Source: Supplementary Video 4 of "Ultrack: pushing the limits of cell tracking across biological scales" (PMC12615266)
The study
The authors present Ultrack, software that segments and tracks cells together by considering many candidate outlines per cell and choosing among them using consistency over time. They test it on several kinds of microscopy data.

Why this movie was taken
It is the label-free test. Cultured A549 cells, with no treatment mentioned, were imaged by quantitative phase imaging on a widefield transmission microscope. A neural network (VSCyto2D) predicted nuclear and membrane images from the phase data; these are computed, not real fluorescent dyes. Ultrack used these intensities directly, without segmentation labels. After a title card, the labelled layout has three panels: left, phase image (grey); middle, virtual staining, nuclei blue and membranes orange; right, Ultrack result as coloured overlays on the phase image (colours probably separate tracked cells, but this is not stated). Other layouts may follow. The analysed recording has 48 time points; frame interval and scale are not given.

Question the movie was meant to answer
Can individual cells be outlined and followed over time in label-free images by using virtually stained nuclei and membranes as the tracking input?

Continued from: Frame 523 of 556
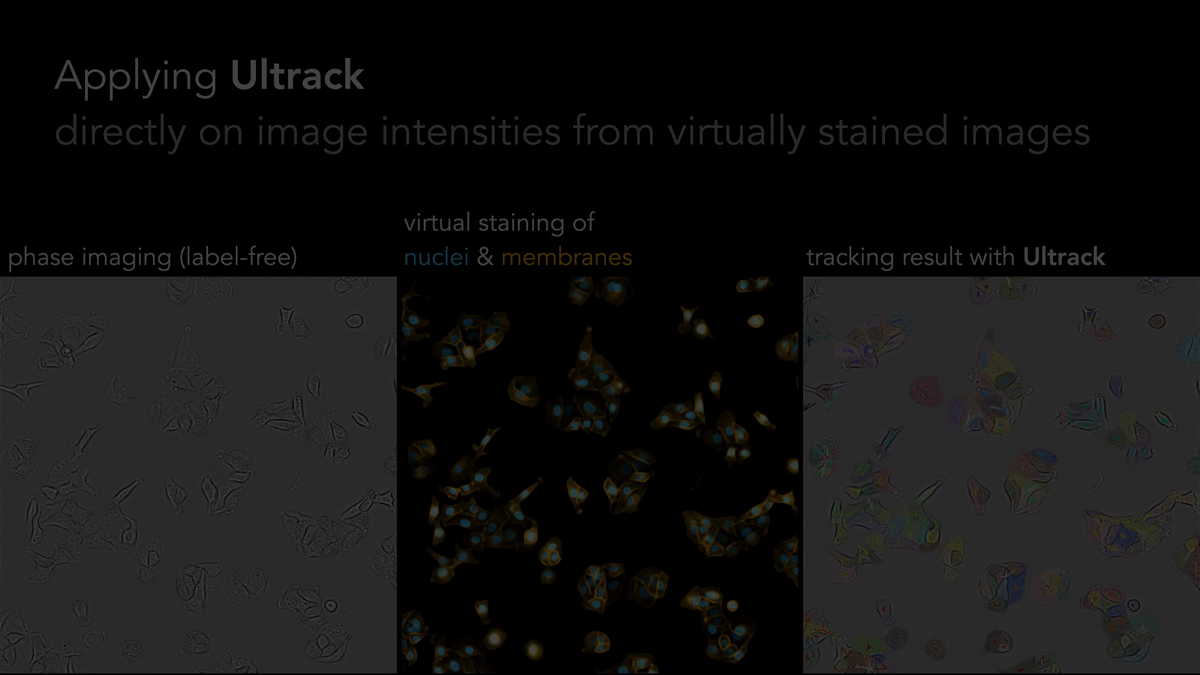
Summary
A549 cells build and reshape islands by balancing substrate traction, cell–cell contact and cortical tension, while division adds cells from within. The culture was paused until about frame 186 and then played 48 time points to about frame 465; frames from 466 replay the first of them. Early on, cells mostly remodelled their edges, and predicted nuclei stayed near 115–120. From about frame 240 mitoses became frequent, and the count climbed to about 200 by the end, while the area covered by cells grew by a similar factor, about 1.7. Cells rounded for only a time point or two, became pairs, and respread more slowly beside their neighbours. By frame 323 four cells of the top-centre island had divided within a few time points, including its leading cell, whose daughter re-extended the point and later bridged to the island above. The two compact lower islands approached repeatedly before joining soon after frame 271. Isolated upper-right pairs drew out into spindles (373–425), while daughters inside islands packed together. The replay shows protrusions forming and reversing and one division (519–523). Adhesion and actomyosin forces are inferred from shape. With no frame interval given, rates are unknown.

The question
The movie answers it partly. Predicted nuclei and membranes let Ultrack outline most cells separately, even in crowded islands (frames 163 and 323), and overlays and trajectory lines continue through crawling, rounding and division. Errors remain, some despite clear predictions. The seamed body left of the top-centre island kept one overlay over two predicted nuclei and a membrane line until it separated (171–318), and the round doublet at upper right kept one overlay throughout. One spindle was only partly covered at first (157), and a large central-island cell changed overlay while its single nucleus stayed undivided (523). Lineage links cannot be read reliably, because the meaning of the colours and lines is not stated. There is also no manual ground truth or tracking without virtual staining, so neither accuracy nor benefit can be judged.

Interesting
Neighbouring cells often divided almost together: both halves of the seamed body and four top-centre cells by 323, the upper-right pair by 373, and two upper-left cells between 373 and 425. They could be sisters or clone-mates; in lineage trees of human cancer cells, related cells have correlated cycle lengths even out to second cousins [PMC7018508]. I am confident of the divisions but unsure of kinship, because chance would also pair some events in a proliferating culture. Longer lineages with a FUCCI reporter, compared with randomly paired cells, would test it.

Rounding alone does not identify mitosis here. The upper-left round cell stayed round for about 25 time points and then flattened as one cell with one nucleus (about 331), and two elongated cells rounded and lengthened again without dividing (by 475). The upper-right doublet stayed round to the end, yet its outline grew about 1.8-fold in area, so it was probably alive and growing without spreading. Partial loss of adhesion can round interphase cells [PMC10165398], which would fit, but arrest is not excluded for the cell at the large left island's tip. A histone reporter with viability and caspase dyes would separate these.

Probable daughters with few neighbours became spindles, whereas those in islands packed together (323–425). Contact may restrict polarization, but with so few cases I hold this weakly. Daughter shape could be compared across micropatterned neighbour numbers, with and without E-cadherin.

